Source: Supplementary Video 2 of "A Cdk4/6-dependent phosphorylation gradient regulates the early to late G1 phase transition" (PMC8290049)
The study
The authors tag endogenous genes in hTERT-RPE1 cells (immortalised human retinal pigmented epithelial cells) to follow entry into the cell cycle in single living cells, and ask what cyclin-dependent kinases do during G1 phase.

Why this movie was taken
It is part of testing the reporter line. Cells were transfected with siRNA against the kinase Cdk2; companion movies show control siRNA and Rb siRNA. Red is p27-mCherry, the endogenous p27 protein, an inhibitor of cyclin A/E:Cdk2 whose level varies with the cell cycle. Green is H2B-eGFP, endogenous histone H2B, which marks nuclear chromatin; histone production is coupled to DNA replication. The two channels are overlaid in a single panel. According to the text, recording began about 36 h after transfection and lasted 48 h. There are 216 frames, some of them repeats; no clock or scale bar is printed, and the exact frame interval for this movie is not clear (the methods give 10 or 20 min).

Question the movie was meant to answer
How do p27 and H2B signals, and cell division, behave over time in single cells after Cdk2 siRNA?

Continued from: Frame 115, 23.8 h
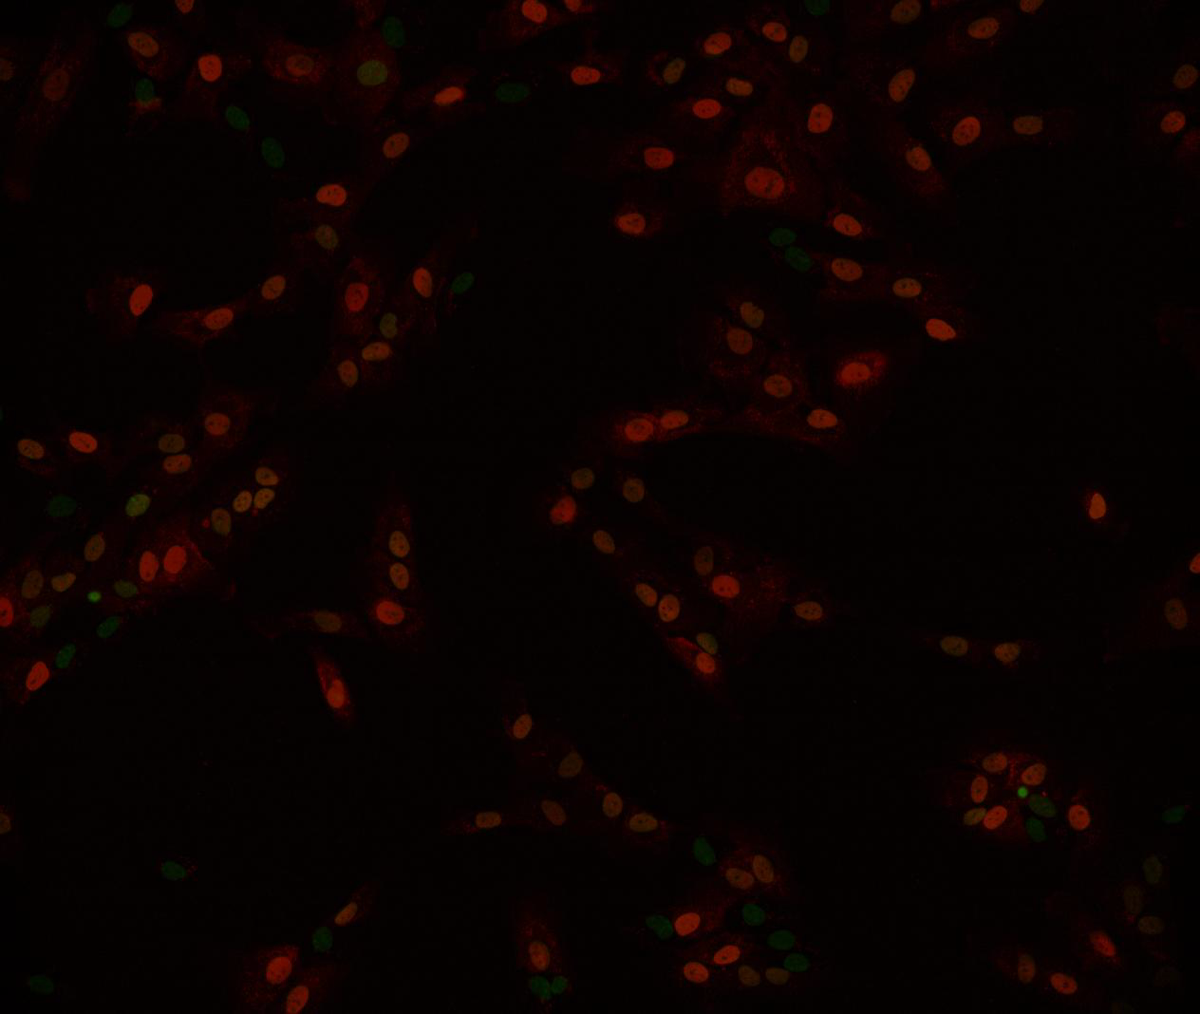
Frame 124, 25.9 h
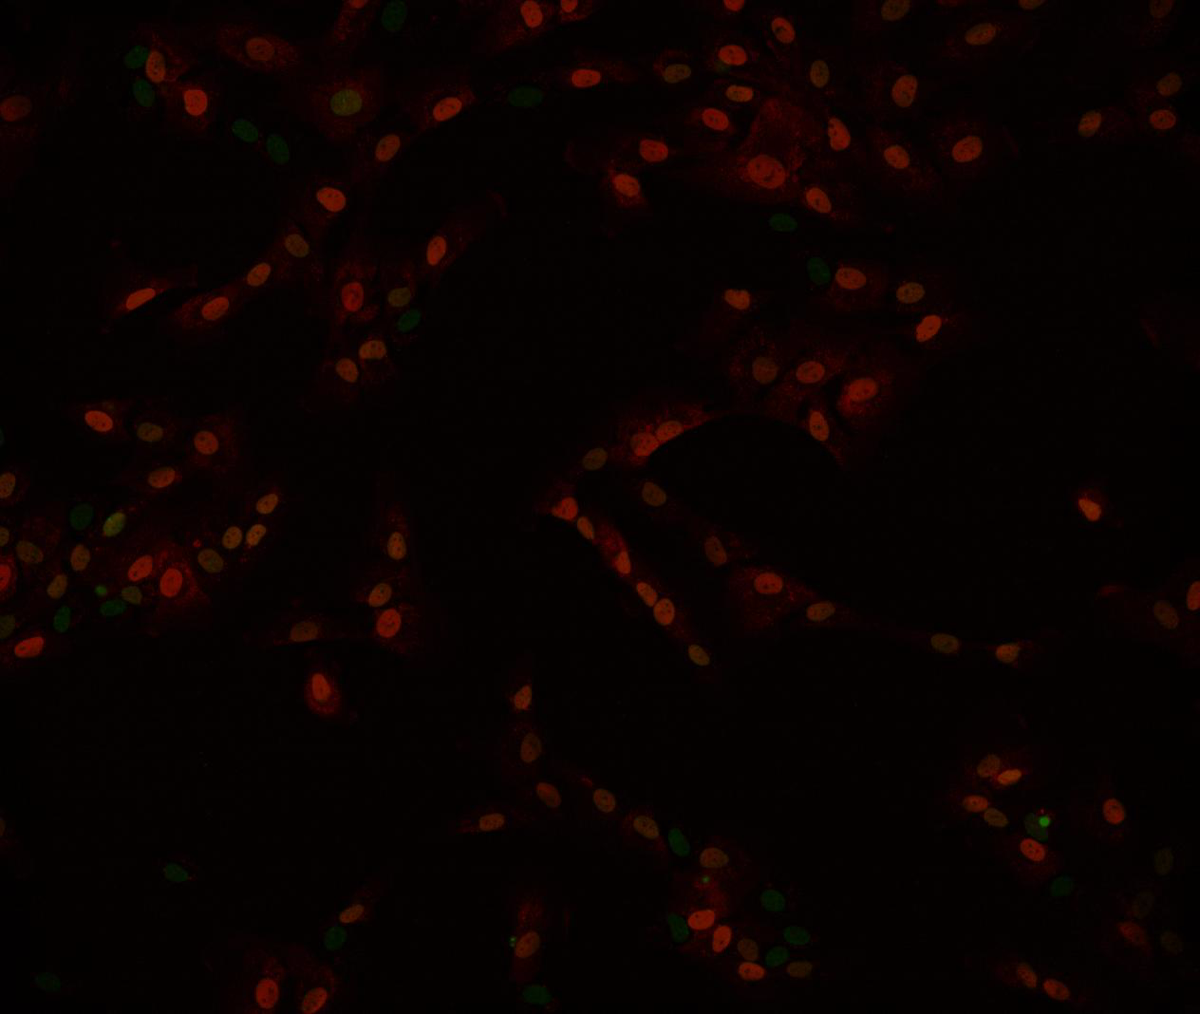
Division pauses in this field, while cell death continues. I see no new metaphase, anaphase or fresh daughter pair over these two hours, whereas earlier intervals each held at least one mitosis. The window is too short to call this a Cdk2 effect, but it fits fewer cells remaining in G2 as more settle into a p27-positive state.

In the lower-margin cluster, one of two adjacent p27-bearing cells rounds up and brightens at about 24.7-25.2 h, its H2B collapsing into a compact spot. By 25.9 h only a tiny H2B speck in p27 haze lies near that site, so a p27-positive cell has condensed and died. The condensed H2B sphere in the lower-right cluster persists and has swung back against the intact nucleus beside it. It may be undergoing engulfment, since RPE1 cells can take up dead cells in other work (PMC10356898), or it may just overlap.

The small nuclei of the left cluster keep both p27 and H2B as they spread apart, and the central p27-bearing cells draw into a file. I still see no convincing p27 clearance.

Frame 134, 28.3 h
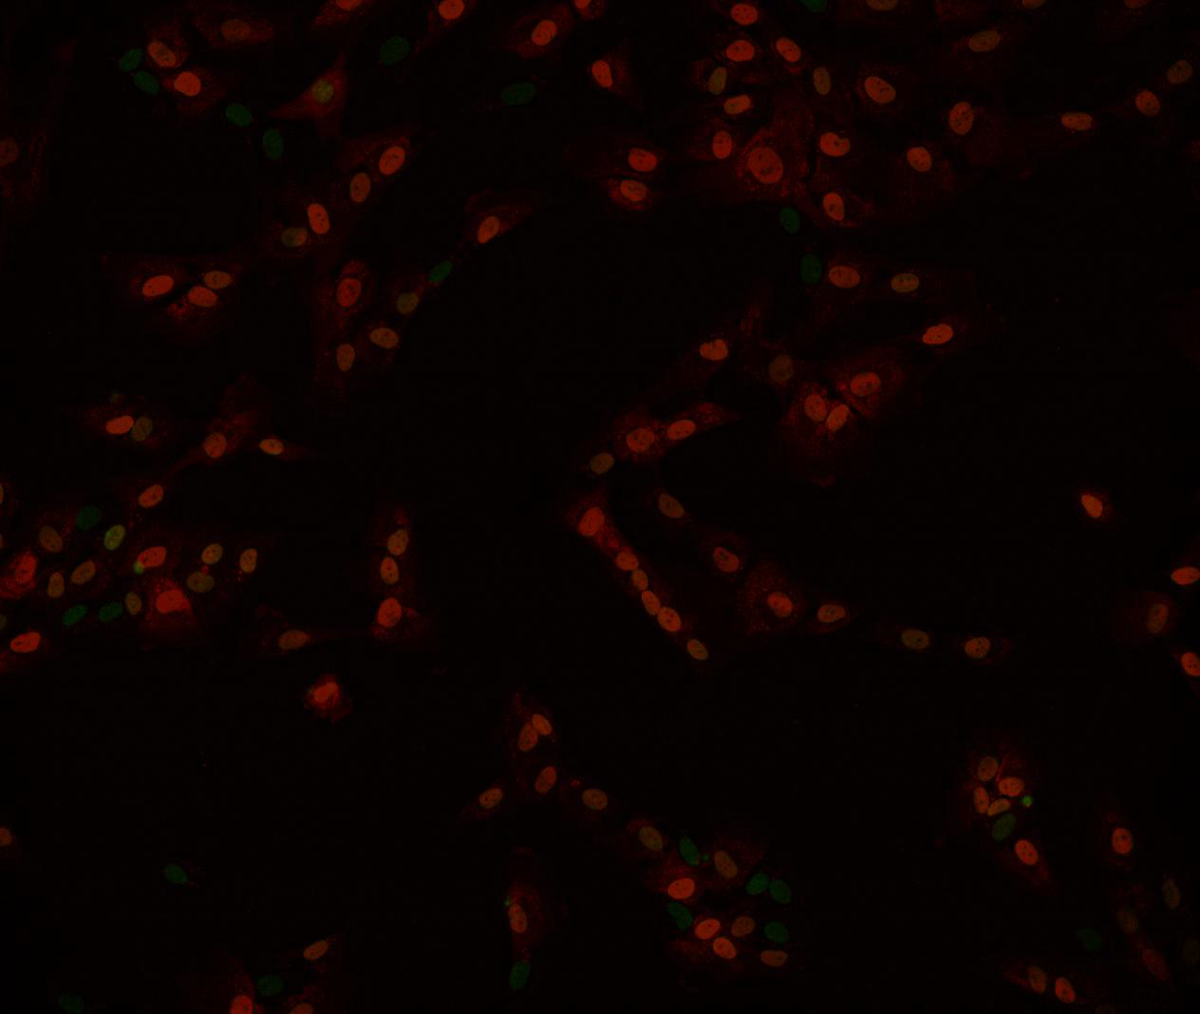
No cell divides in this interval either: I see no new metaphase, anaphase or daughter pair, which extends the pause to more than five hours. This fits the pool of cells already in G2 being used up while most others sit in G1 or quiescence with high p27. In the control siRNA movie, by contrast, cells keep dividing through this stage, so the pause is not a general result of imaging or transfection.

The cells are still motile. At the edge of the left cluster, one of three small p27- and H2B-bearing cells breaks away between about 27.1 and 27.6 h. Its nucleus looks compact and bright just after release, then elongates by 28.3 h. Rear detachment and recoil probably explain this better than mitosis, since no second nucleus appears. The central cells line up in a tighter file without clearing p27.

The condensed H2B body in the lower-right cluster now lies apart from the intact nucleus it overlapped, which weakens my engulfment suggestion. H2B-only nuclei still gain no visible p27, consistent with a reporter-negative minority.

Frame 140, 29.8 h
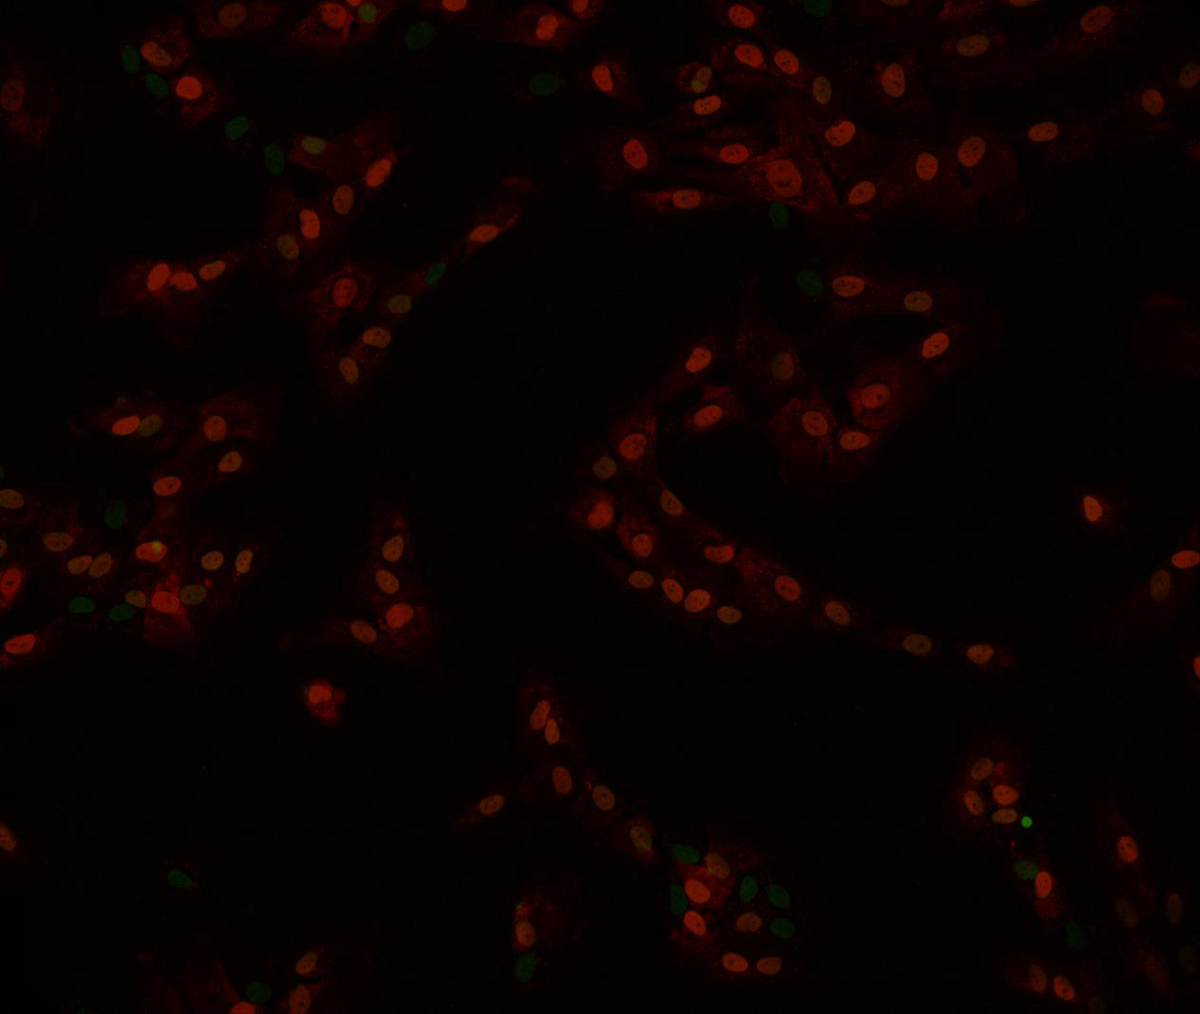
Division resumes in one cell, so the pause was not a fixed arrest. In the upper left, a cell with visible nuclear p27 and bright p27 haze in its cytoplasm enters mitosis: its chromatin forms a plate at 28.6 h, while p27 fills the rounded cell, and separates at 28.8 h. By 29.0 h two daughter nuclei lie along the same line, still joined by a p27-filled bridge; they move apart, and the one I can follow keeps both H2B and p27 at 29.8 h. Dispersed p27 fits nuclear-envelope breakdown. A cell can therefore finish dividing with p27 still visible, as at 20.9 h, although this mother had much less nuclear p27 than the bright non-dividing cells around it.

Elsewhere, p27-positive cells only rearrange. The central file loosens into a curved arc, and two touching nuclei to its right slide apart with p27 intact, so this is migration rather than division. The condensed H2B body now lies outside its cluster, further favouring a dead remnant over engulfment.

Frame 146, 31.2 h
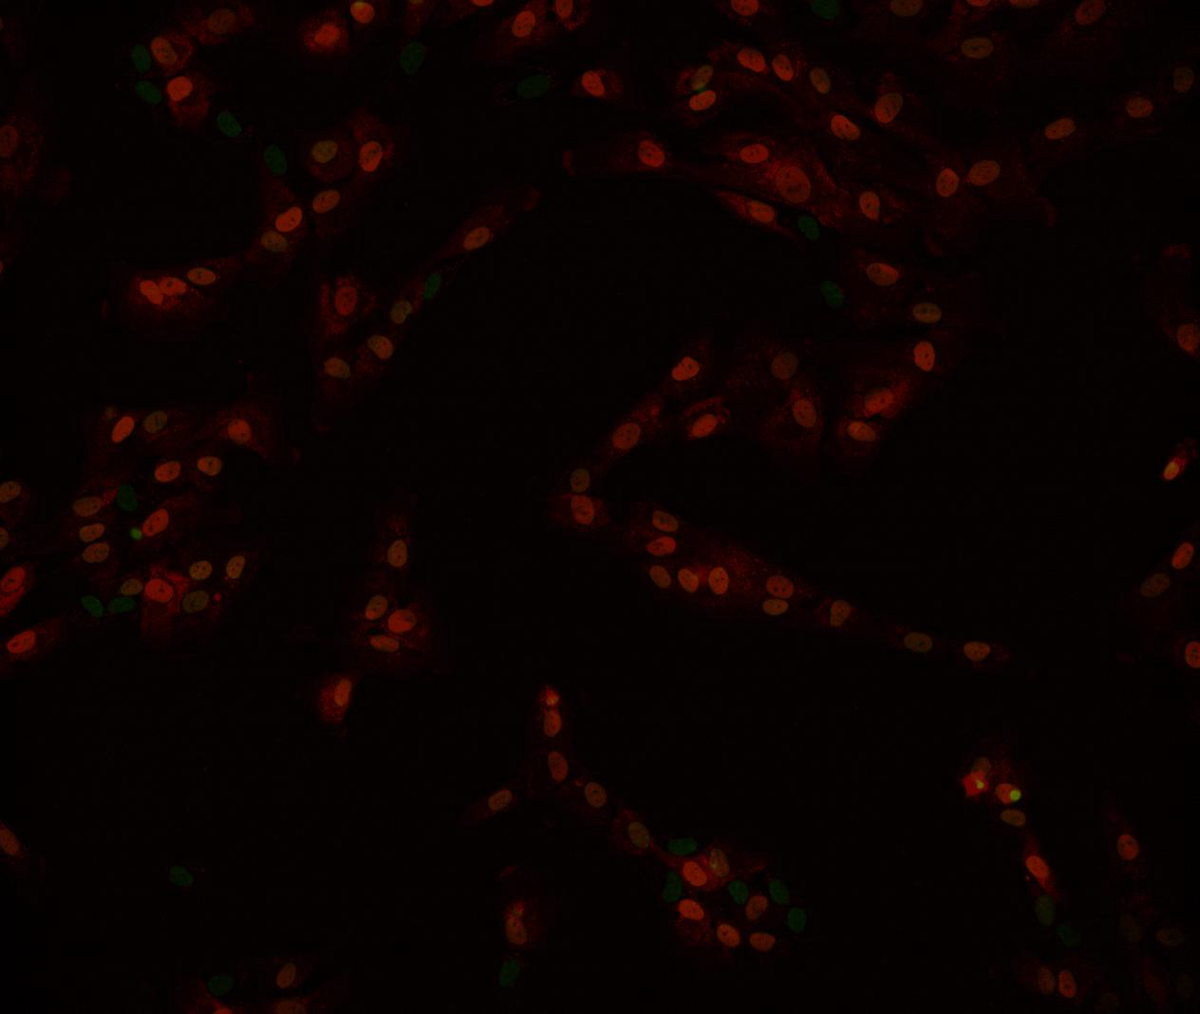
P27-positive cells are now dying, so the non-dividing group is losing members as well as holding. In the central arc, one p27-rich cell shrinks into a compact bright body by 30.2 h, then fades to a small remnant, and no intact nucleus remains there by 31.2 h. In the lower-right cluster, another p27-bearing cell collapses from about 30.7 h into irregular p27 with bright H2B spots, suggesting fragmented, condensed chromatin. At the tip of the lower-centre file, one of two touching nuclei contracts to a bright p27 speck. No daughters follow, so apoptosis fits better than mitosis; the brightness probably reflects cell shrinkage, not new p27. Cdk2 loss, transfection stress or light damage could each contribute.

The older H2B body again overlaps a cluster nucleus, so its position at 29.8 h did not rule out engulfment.

The surviving arc cells regroup with p27 intact, and I see no clear mitosis or p27 clearance.

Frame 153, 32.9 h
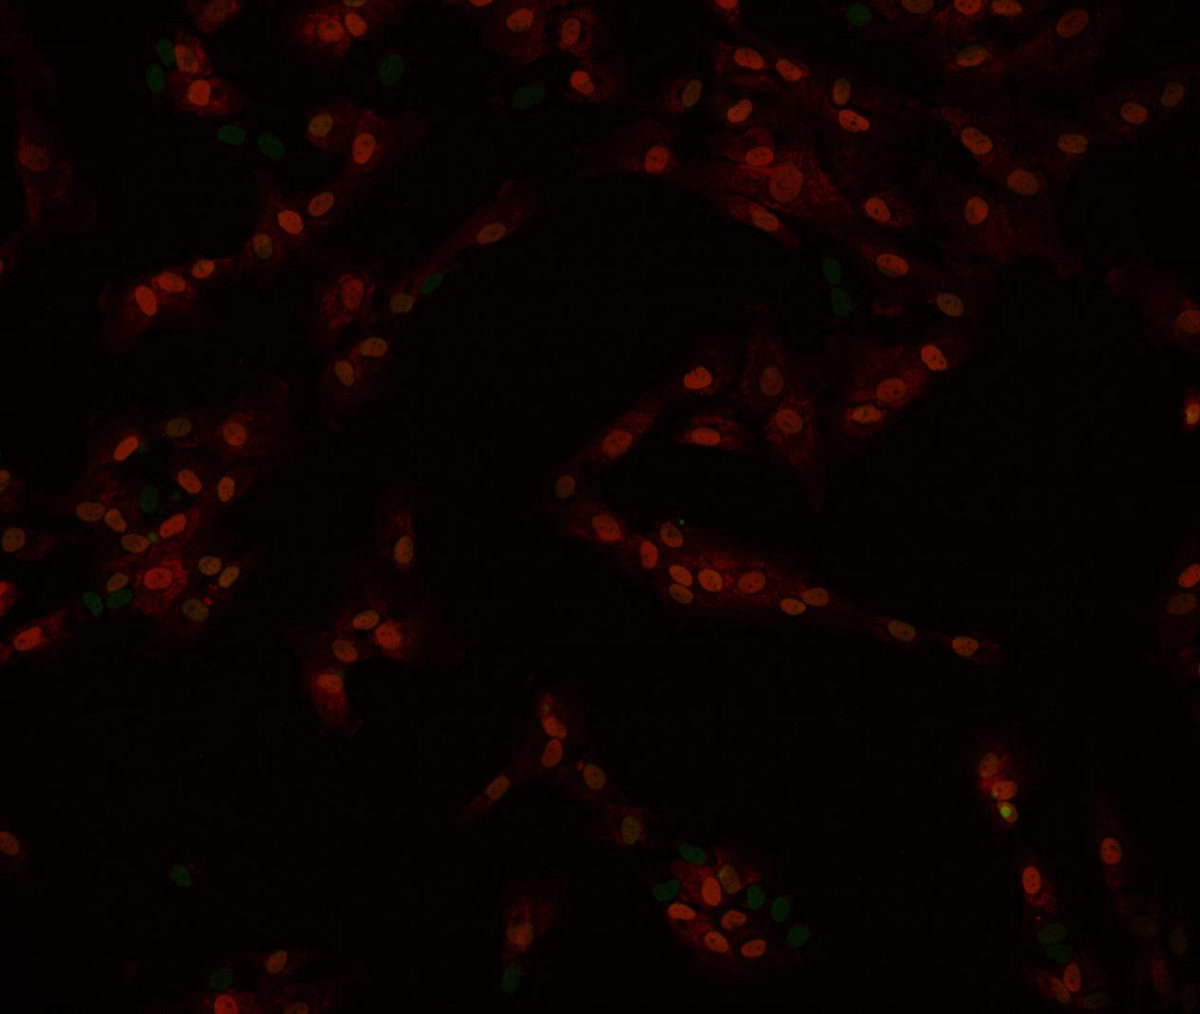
The surviving cells remain in a p27-positive, motile, non-dividing state: I see no metaphase, anaphase or new daughter pair, and no tracked cell clears p27. In the central arc, p27-bearing nuclei keep their signal while their cells stretch and shift, and the file below only reshuffles its members. The rise in nuclear p27 has levelled off, so production and slow turnover are probably balanced, as in G1 or quiescence. Control siRNA cells at this stage still divide and keep low p27, which points to the Cdk2 siRNA.

Two H2B-only cells at the right end of the arc come together by migration. They still gain no p27, again consistent with a reporter-negative minority.

Dead-cell remnants are fading or staying attached to neighbours. The p27 speck at the tip of the lower-centre file weakens beside intact nuclei, supporting death there. In the lower-right cluster, the collapsed cell is reduced to small bright p27 patches among living nuclei, and a bright H2B body still overlaps the lowest one. Adhesion or engulfment by neighbours could explain this, but overlap alone cannot tell which.

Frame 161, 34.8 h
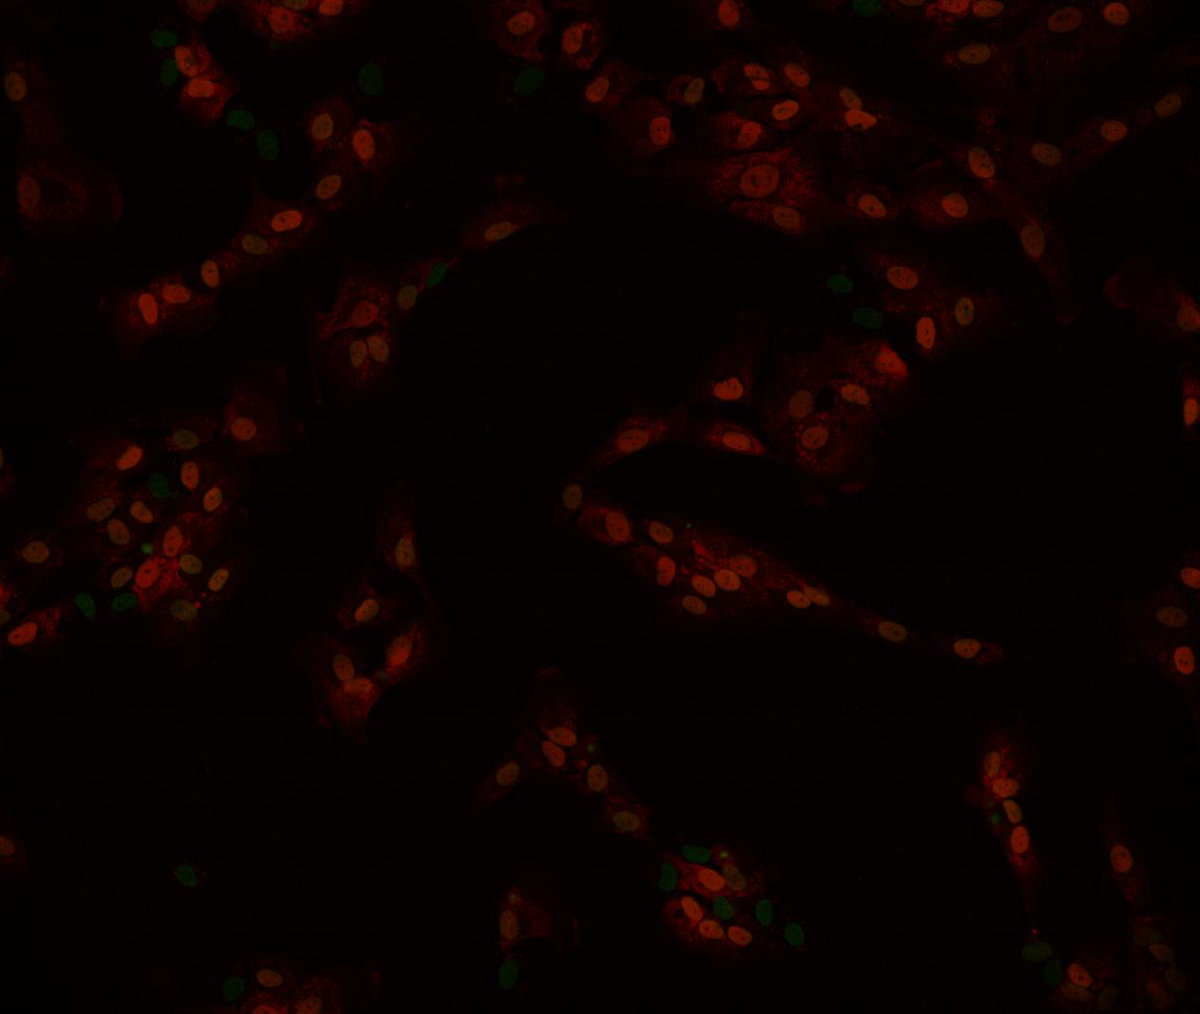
The population keeps its p27-positive, motile, non-dividing state, and I see no convincing metaphase, anaphase or p27 clearance. In the central arc, the p27-bearing cells draw into a tighter group and push a thin, broad front into the open space below. One member, toward the group's upper right, becomes compact from about 34.1 h, and by 34.8 h its p27 is dense and its nuclear outline hard to see. Local retraction, which thickens the cell and concentrates the signal, is the simplest explanation; early apoptotic shrinkage is possible, but there is no fragmentation yet.

In the lower-right cluster, the bright H2B body dims after about 33.8 h, leaving a faint speck beside an intact nucleus carrying both reporters. A neighbour may be digesting a dead remnant, though dispersal or loss of focus could look similar. The two H2B-only cells that met at the arc's right end separate again, still without visible p27, so their contact was transient.

